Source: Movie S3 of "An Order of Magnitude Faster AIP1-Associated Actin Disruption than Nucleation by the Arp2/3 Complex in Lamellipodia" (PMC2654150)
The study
The authors use live fluorescence microscopy in XTC cells, a Xenopus fibroblast line, to study how actin filaments are severed or disrupted and assembled in lamellipodia, and the part played by cofilin and the protein AIP1.

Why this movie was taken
It shows the response to serum of a cell expressing EGFP-actin, with no LIM-kinase overexpression mentioned; a companion movie shows a cell overexpressing LIM-kinase, which inactivates cofilin. Cells spread on poly-L-lysine-coated glass without serum for about 4 h, then medium with 5% fetal calf serum was perfused. Single panel, greyscale: brightness reports EGFP-actin. The printed clock (minute:second) runs from 00:00 to 12:00 over 145 frames, so about 5 s per frame if evenly spaced. The label "FCS" is absent in the first frame and present in the last; the exact time of serum addition is not stated. Scale bar 5 µm according to the movie caption (the related figure gives 10 µm for its own bars). Imaged at 21–23°C.

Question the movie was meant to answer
Does adding serum change the actin or the cell edge, and if so how, where and how soon?

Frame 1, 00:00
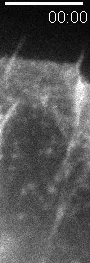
This is the spread margin of an XTC fibroblast, where a lamellipodium, a thin sheet of branched actin, meets the medium. In these cells, as known from other work, filaments assemble largely near the leading membrane with barbed ends facing it, the network flows rearward, and filaments are lost throughout the sheet, some within seconds of incorporation (PMC9252579). Cofilin, helped by AIP1, severs and disassembles old filaments, replenishing the monomer pool. Protrusion therefore depends on assembly at the edge outpacing retrograde flow, and on a supply of polymerizable actin. EGFP-actin reports both filaments and diffuse monomer, so brightness alone does not separate them.

The cell is still serum-starved, with no FCS label yet. It already holds an actin-rich band a little over 3 µm deep by the caption's scale, fairly even and without a markedly brighter rim at the membrane, so nothing here points to a burst of edge assembly. Two thin bundles project past the margin like filopodia, one continuing into a thick bundle that runs back into the cell. Behind the band, actin is sparser, with scattered puncta, perhaps endocytic or adhesion-related, and oblique bundles that are probably contractile. One frame cannot show flow or turnover. Serum will test whether receptor signalling, probably through Rac and Arp2/3, shifts this balance, and with what delay.

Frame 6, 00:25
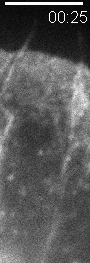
The starved cell is already protruding: with no FCS label yet, the membrane between the two filopodia advances about 0.5 µm in 25 s, roughly 1 µm/min. The deeper puncta and bundles do not move forward with it, so this is not drift of the whole cell. Edge assembly therefore outpaces retrograde flow under basal signalling, and the lack of a bright rim at the start did not mean a quiet edge. Serum must be judged against this moving baseline.

Advance is greatest in the concave stretch beside the actin-dense filopodium base, where the sheet gains about 0.7 µm and fills the notch. The spike there is not engulfed: it swings upright and dims but stays faintly visible ahead of the membrane, more like a free shaft tilting out of focus than one being resorbed. The dense patch at its base becomes dimmer and more spread out, perhaps as its filaments disassemble or disperse, though focus could contribute. Meanwhile, the front end of the oblique bundle behind the band retreats about 0.8 µm, roughly 2 µm/min, consistent with retrograde flow or contraction, or with loss of its tip. The other filopodium persists while its base slides sideways along the margin.

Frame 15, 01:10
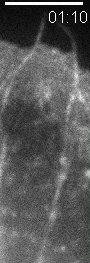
The starved cell is still pushing its margin out, with no FCS label yet. Between and beside the filopodia the membrane gains about 0.5 µm in 45 s, slower than before. Beyond the right-hand filopodium it stalls or slips back slightly, so basal protrusion varies locally even without serum.

Rearward flow of the actin network is now visible. The front of the dense patch moves inward by roughly 1.5 µm, and beads on the deeper bundle also creep rearward. Because this patch reconcentrates at the filopodium's root, its earlier dimming was probably not lasting disassembly. The filopodium itself brightens and bends, probably by gaining filaments or settling into focus, and flexes like a largely unattached shaft. The other filopodium's base slides about 1 µm along the margin.

Behind the band the sparse zone darkens, while actin clumps at the band's rear, suggesting loss or local gathering of filaments there. Deeper bundle segments become one continuous beaded cable, perhaps aligned by myosin.

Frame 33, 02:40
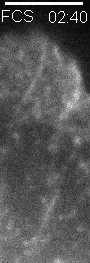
The starved cell keeps extending before serum arrives: its front gains about 1 µm between 01:10 and 02:10, then nearly stalls. The band meanwhile deepens from about 4 to 5.5 µm, mainly as its front advances while its rear boundary holds or creeps inward, so filaments persist farther from the edge. The network still flows rearward at roughly 1.7–1.9 µm/min, so edge assembly must have supplied well over 2 µm/min. Beads on the deeper cable move rearward about 2 µm by 02:25, while its link to the right-hand filopodium thins, perhaps under contraction or bundle disassembly.

The stalled notch beside this filopodium restarts. Actin concentrates there by 01:25, then spreads along the flank as the margin pushes outward, engulfing the shaft. Local assembly or a folded ruffle could explain the accumulation.

FCS is first marked at 02:35, just after focus is lost completely at 02:30. The margin then already sits back from its 02:25 position, by roughly 0.3–0.8 µm to the right of the left-hand filopodium by 02:40, while deep features stay in register. Protrusion has therefore stopped and begun to reverse around the time of perfusion. So early a change could be mechanical disturbance as well as signalling. The left-hand filopodium's loss from view and the general softening are not evidence of actin disassembly, because focus is still poor.

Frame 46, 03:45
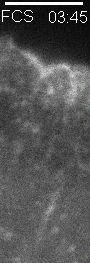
Serum perfusion turns a protruding margin into a retracting one: over the minute after the FCS label the sheet to the left of the notch withdraws 1–2 µm while a small lobe forms beside it. The withdrawal runs at about 1.2 µm/min from the first frames after addition. The network continues to flow inward at about 1.6–2 µm/min, no faster than clearly before serum, so a sharp drop in edge assembly would be enough to pull the membrane back. Stronger contraction is not excluded: lysophosphatidic acid, a serum lipid, drives RhoA–ROCK–myosin contraction in other fibroblasts (PMC8191289). The deep cable stays in place, so this is not drift.

The lobe gains only about 0.3–0.5 µm outward by 03:10 and stands out mostly because its neighbours retreat. It is initially actin-poor, then carries a bright actin rim by 03:25. That sequence suits a bleb gaining a cortex, or a protrusion switching on edge assembly; returning focus sharpens the rim and leaves the choice open. Between 03:25 and 03:45 its crest sinks about 0.5 µm, while the far right flank advances slightly.

Actin now lines the left edge while the sheet behind it is about a fifth dimmer than before serum and the filopodial root has gone. Filament disassembly could explain this, as could compaction toward the edge. Because dimness persists after focus returns and the deeper cytoplasm has not dimmed, some filament loss is likely.

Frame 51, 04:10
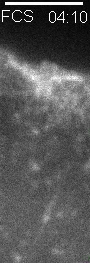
The cell starts a new actin-filled zone at the notch, not by pushing the membrane out but by holding it still while the old rim is carried away. The notch fills by 03:55, and from then on the front there stays within about 0.1–0.2 µm of one position. It looks like a bulge because its neighbours fall back: the left edge, still lined with actin, retreats about 0.6 µm more. The old lobe's actin arc flattens and sinks about 0.8 µm, close to 1.9 µm/min and similar to the flow seen before serum. The membrane in front of it retreats only about half as far, so a gap opens ahead of the arc. The dense actin at the notch also shifts rearward and thickens.

The new zone is dimmer than the rim but brighter than the cell interior from the outset. A membrane newly lifted off its cortex would be actin-poor, so this favours renewed edge assembly balanced by retrograde flow, although a bleb quickly gaining cortex or an overlapping ruffle could look similar. The brightest bead on the deep cable also slides back about 0.6 µm while a nearby punctum barely moves, consistent with retrograde flow or myosin pulling rather than drift.

Actin beneath the right flank spreads into a broad mesh, perhaps rim filaments carried inward before they disassemble.

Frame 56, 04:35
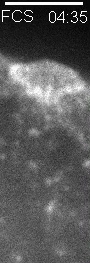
The cell is now building a fresh, actin-filled sheet in front of the old rim, and it widens mainly because the old network is pulled away from the membrane. The crest barely moves, yet the new zone deepens from roughly 1 to 2 µm as the V-shaped rim slides inward 0.5–1 µm, at about 1.7 µm/min on its right arm. The sheet also spreads sideways, filling the concavity on its left, and holds actin fairly evenly through its depth. Edge assembly, probably Arp2/3-driven and balanced by retrograde flow, would fill the gap at constant crest position, although a bleb refilling with cortex remains possible.

Both flanks still retract by 0.3–0.5 µm, so the response is local. Actin gathers at the left end of the old rim, perhaps by compaction.

Behind it, the mesh recedes and thins into an oblique strand, suggesting filament loss or gathering. The deep cable shortens while nearby puncta stay put, consistent with severing, contraction or a tilt out of focus.

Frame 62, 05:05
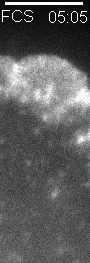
Serum-triggered protrusion now shows net advance: the new sheet's crest gains about 0.3–0.4 µm in 30 s and its right flank somewhat more, while the apex of the old rim slides back about 1 µm. If that rim tracks network flow, edge assembly is supplying roughly 2–3 µm/min of filaments, mostly consumed by retrograde flow. The sheet stays filled with actin as it deepens, further favouring a lamellipodium, probably Arp2/3-driven, over a bleb. The left margin, retracting earlier, now rounds into a second lobe, so protrusion is spreading.

The old rim is breaking up as it flows. Its right arm splits into pieces, a streak near its middle lags behind the receding apex, and its left patch spreads and dims. Severing by cofilin and AIP1 could contribute, as could uneven pulling. Actin gathers at its right end and in a focus where the oblique strand had been, suggesting compaction.

The deep bead moves about 0.9 µm toward the edge while dimming, against its earlier rearward motion, perhaps by bundle contraction or transport.

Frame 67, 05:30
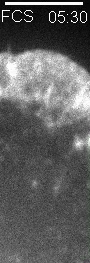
The serum-induced lamellipodium keeps advancing, with a substantial share of its assembly going into protrusion. The crest and right flank gain about 0.3–0.4 µm in 25 s (nearly 1 µm/min), while the old rim's apex moves back about 0.5 µm. A faint patch near the crest drifts rearward about 0.3 µm as the membrane advances. If the patch marks the network, assembly is about 1.5 µm/min; if the apex does, it is about 2 µm/min. The two need not move alike within one sheet, so the true value probably lies near this range.

The two lobes begin to merge as the cleft between them fills. Its elongated actin condenses into a bright focus beneath a faint filopodium-like spike, suggesting convergence or bundling, or local assembly.

The old rim keeps dispersing: its middle patch fades beside a thin streak that barely moves, perhaps a bundle held by adhesion. Disassembly, possibly cofilin-driven, fits the fading, but this marker cannot show severing. Deeper in, a new punctum appears by 05:20, perhaps endocytic actin or a focus change.

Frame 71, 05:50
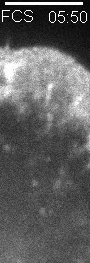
The serum-induced lamellipodium is becoming one continuous front. The left lobe and the cleft gain about 0.3–0.4 µm in 20 s, while the crest and right flank gain roughly 0.2 µm, so the strongest protrusion has moved to the part of the margin that retracted first. The faint spike persists as the sheet rises around its base.

An actin-dense patch appears at the cleft's flank by 05:35, then moves inward about 0.4 µm by 05:50 and joins the bright focus as a side arm. If it marks flow, the network moves rearward at about 1.5–2 µm/min here. The focus therefore probably grows partly by collecting edge-assembled filaments, perhaps through convergent flow or bundling.

The old rim dissolves further: its apex fades and its right arm thins to a streak, while the central streak stays nearly fixed, again suggesting anchorage. Most of the dense focus behind the right flank also breaks up within about 20 s, leaving a remnant at the edge of view, so some of its actin may have moved out of sight. A nearby punctum stays sharp, favouring disassembly or dispersal over general defocus; cofilin is a plausible but untested cause.

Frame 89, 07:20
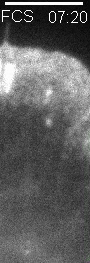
The lamellipodium shifts from advancing to treadmilling roughly in place: the cleft fills by 06:05, the right flank peaks around 06:35, then the margin stalls and the crest slips back by about 0.2 µm. Assembly evidently continues, because a streak under the right flank flows inward at about 1.6 µm/min while the sheet stays filled. New filaments therefore now roughly offset retrograde flow.

Away from that flank, the band's rear boundary holds about 3.5 µm from the edge after 06:20, and by 07:20 actin dims from front to rear. This suggests that filaments are lost about as fast as they arrive, plausibly through cofilin and AIP1. The right-hand mesh first extends over 1 µm inward, then thins, so its clearance lags.

The bright focus repeatedly spreads and regathers, ending as a 2 µm bundle aligned with a filopodium now over 1 µm long, perhaps its root. The central streak thickens, then fades without net displacement, again suggesting anchorage.

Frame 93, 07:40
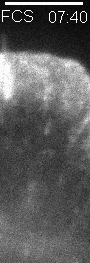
The lamellipodium now tips from treadmilling into retraction, with edge assembly no longer keeping up with rearward motion. The margin beside the filopodium withdraws about 0.5 µm in 20 s, the crest about 0.3 µm, and the right flank barely moves. The punctum below the sheet also slides back about 0.5 µm, mostly after 07:25, whereas a deeper one stays put, so this is not drift. Weaker assembly or a stronger myosin pull could explain it. The central streak's companion punctum now moves, so any anchorage I inferred there was at best temporary.

The bright bundle lengthens from about 2 to 3 µm: its rear end moves inward while its front fills in to the membrane beneath the filopodium. That strengthens the root interpretation, with growth by polymerization or by gathering neighbouring filaments.

The upper central punctum fades into a streak, and the right-hand mesh draws into an oblique strand, consistent with bundling under tension. Faint deeper strands also appear, though a focus change could reveal them.

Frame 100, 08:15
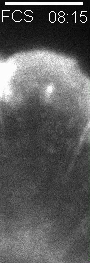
The lamellipodium renews edge assembly at its crest rather than retracting as a whole, so the tip into retraction I described was brief there. The crest regains about 0.2 µm while the left flank withdraws by up to about 0.6 µm beside the bundle and the far right by about 0.2 µm, doming the margin. By 08:00 a denser actin band just over 1 µm deep lines this dome, while the sheet behind it thins. An actin patch in the right flank moves inward about 0.3 µm in 10 s (roughly 2 µm/min), so the band probably consists of fresh network carried rearward, with older filaments behind it disassembling. Thickening of the sheet as its flanks draw in could contribute.

In the depleted zone, a faint streak brightens from 07:45 and condenses into a compact focus almost without net movement, suggesting filaments gathering or polymerizing at an anchored site, perhaps an adhesion. The filopodium disappears by about 08:00 as its root broadens at the withdrawing margin, perhaps by resorption, though it may have tilted out of focus. The right-hand strand straightens and reaches over 1 µm deeper, supporting bundling under tension.

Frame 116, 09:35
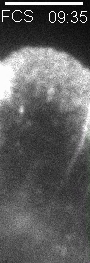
Edge assembly spreads from the crest to both shoulders, turning the doming I described into a broader serum-fed lamellipodium. The right shoulder rounds out and its membrane gains roughly 0.4 µm, most steadily after 08:55. The left shoulder also advances about 0.2 µm, mainly after 09:00, and only the far left edge beside the bundle stays back. The crest gains about 0.2 µm by 08:40 and then holds.

The bundle at the withdrawn left edge is now the densest actin in view, a body of about 2–2.5 µm² that stays this large throughout. It lies where a filopodial root had been, so it probably collects lamellipodial filaments by convergent flow or crosslinking. Its core saturates the display, so its actin content cannot be followed.

The depleted zone behind the dense rim refills, leaving mottled actin 2.5–3 µm deep on the right. Rearward flow at the earlier 2 µm/min could carry network that far in 80 s, so the network survives the crossing, though not necessarily the same filaments. Sharper focus after 08:15 may exaggerate the early filling.

The central focus elongates, then fades with little net movement, suggesting disassembly at a still-anchored site. Actin also concentrates along the oblique strand, probably from inflow. Deeper in, a diffuse, probably out-of-focus signal moves toward the margin by over 1 µm while puncta stay put, perhaps thick cytoplasm shifting forward.

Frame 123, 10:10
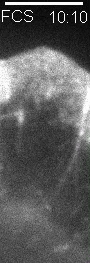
The margin tips back toward retraction while its crest holds, so assembly now matches rearward flow only at the peak. The right flank withdraws gradually by about 0.2–0.3 µm. The left shoulder follows, mostly after 09:45, by a similar amount, leaving a blunt point instead of the broad lamellipodium I described. Weaker edge assembly or a stronger myosin pull would both fit.

The dense left bundle starts to break up, its bright area falling from about 2.4 to 1.4 µm² by 10:05. Beneath it a small punctum brightens, slides rearward about 0.5 µm and, from about 10:00, grows a side arm and then a faint rearward tail. The node may be material shed from the bundle and carried back, or a contractile site where filaments converge; local polymerization is possible.

Flow continues behind the edge: the rear boundary of the right-hand mesh moves inward by roughly 0.8 µm (about 1.4 µm/min), so the network again survives the trip across the sheet. The neighbouring strand brightens at its front and shifts sideways, perhaps recruiting filaments. The central focus fades by 09:50, then re-forms as an oblique patch near the same place, so its earlier fading was not final disassembly. Deep puncta barely move, ruling out drift.

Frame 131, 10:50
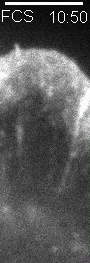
The cell now moves edge assembly to its left shoulder: the membrane there gains 0.3–0.5 µm, mostly after 10:15, while the crest holds or slips by about 0.1 µm and the far right edge withdraws about 0.3–0.4 µm. The blunt point becomes a broad dome, so protrusion is redistributed rather than lost. A filopodium-like spike about 0.3 µm long emerges on this shoulder by 10:45 as the neighbouring root bundle roughly halves in bright area and spreads, probably splaying or partly disassembling.

Retrograde flow continues. A kink on the right-hand strand travels rearward and sideways at about 2 µm/min, and the node at about 1.2 µm/min, losing its side arm and stretching into a streak. The strand's deep end barely moves, suggesting it is anchored there; the central focus also stays put.

Beneath the crest, the actin-poor zone reaches nearer the membrane despite this inward supply, favouring local filament loss, plausibly by cofilin, or diversion into the flanks. Deeper in, an elongated punctum resolves into two that separate sideways, unlike flow.

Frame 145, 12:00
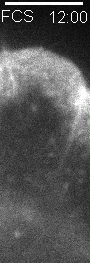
The serum-fed lamellipodium ends the movie treadmilling: the crest holds and the left shoulder gains about 0.3 µm or more, while the right flank loses ground. The right flank indents by up to 0.3 µm by 11:15, partly refills by 11:35, then withdraws again to end about 0.2–0.3 µm back.

The left filopodium lengthens to nearly 1 µm by 11:25 as its root forms inside the sheet, while the last of the dense bundle disperses. The root's rear end moves inward at about 2 µm/min, matching flow, so it probably polymerizes at the membrane and is carried back with the network. By 12:00 the spike has nearly gone and the root's front has left the edge, suggesting that tip assembly stopped.

Network refills the thinned zone beneath the crest, yet the band still ends about 2.5–3 µm from the membrane. Continued filament loss there fits cofilin and AIP1, though this movie cannot test them.

The node disappears and the right strand's deep half fades by 11:15, ending any anchorage there. A deeper punctum stays bright, favouring disassembly or release over defocus alone. Two puncta in the cleared zone creep rearward at only about 0.4 µm/min, perhaps uncoupled from flow.

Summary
The XTC cell margin balances filament assembly at the membrane, retrograde flow, and disassembly that returns actin for reuse. The starved cell was already protruding at nearly 1 µm/min against rearward flow of 1.5–2 µm/min, and its actin band had deepened to about 5.5 µm; the front nearly stalled after 02:10. The FCS label appears at 02:35, just after a moment of lost focus, and the margin immediately began to withdraw at about 1.2 µm/min. By 03:45 the left margin had fallen back 1–2 µm with an actin-lined edge, beside a small lobe. From about 03:55 to 04:35 the cell built an actin-filled sheet ahead of the old rim, which was carried inward and broke up. The sheet advanced until about 06:35, then largely treadmilled, with small, shifting advances and retractions to 12:00. Measurable flow after serum was again mostly 1.5–2 µm/min, so changes in edge assembly could account for much of the edge's behaviour. The rebuilt band was mostly 2.5–4 µm deep, suggesting filament loss roughly matched supply. Rac and Arp2/3 probably drive assembly, and cofilin with AIP1 plausibly drives loss, but EGFP-actin shows neither directly.

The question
Yes, with limits on cause. After serum the edge stops protruding and retracts within seconds of the label (02:35–04:10), a filled sheet stands ahead of the old rim by 04:35, net advance resumes by 05:05, and a continuous dome forms by 06:05. The rebuilt lamellipodium is shallower but roughly 1.5 times brighter in EGFP-actin than the starved one. Serum did not start protrusion, and the margin stayed about 1 µm short of its pre-serum position although much of the left side recovered its 03:45 position. The response is therefore remodelling and renewed assembly more than lasting extension. In the companion movie of a LIM-kinase-overexpressing cell, edge and actin pattern were almost static before serum. After serum the edge stayed nearly still for about 2–3 min, then slowly drew back by about 1–3 µm over the rest of its 20 min, without building a new sheet. That contrast fits a need for active cofilin in rapid remodelling, but it compares one cell with another that started in a different state. The focus loss at perfusion and the lack of a serum-free perfusion control also limit causation.

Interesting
First, retraction precedes the new lamellipodium, and the old rim moves inward at the pre-serum flow speed. A pause in edge assembly could explain the retreat without extra contraction, though serum lipids can activate Rho and myosin in fibroblasts (PMC8191289). Sequence: fairly sure; mechanism: low confidence. Test with serum-free perfusion, lysophosphatidic acid alone, ROCK or myosin inhibitors, and Rho and Rac biosensors.

Second, actin converges on the left cleft (05:30), becomes a dense bundle of about 2–2.5 µm² (08:15–09:35), and disperses by about 11:05, while filopodia come and go there. Filopodial roots may gather lamellipodial filaments as well as polymerize at their tips. Moderate confidence. Image fascin and VASP, with single-molecule actin speckles to separate recruitment from growth.

Third, a central focus (08:15) brightens, elongates, fades and re-forms with little net movement while nearby network flows inward. It may be an adhesion or other substrate-held site that engages only intermittently. Low to moderate confidence, since focus changes contribute. Image paxillin or talin with actin by TIRF, and compare integrin-binding substrates with poly-L-lysine.

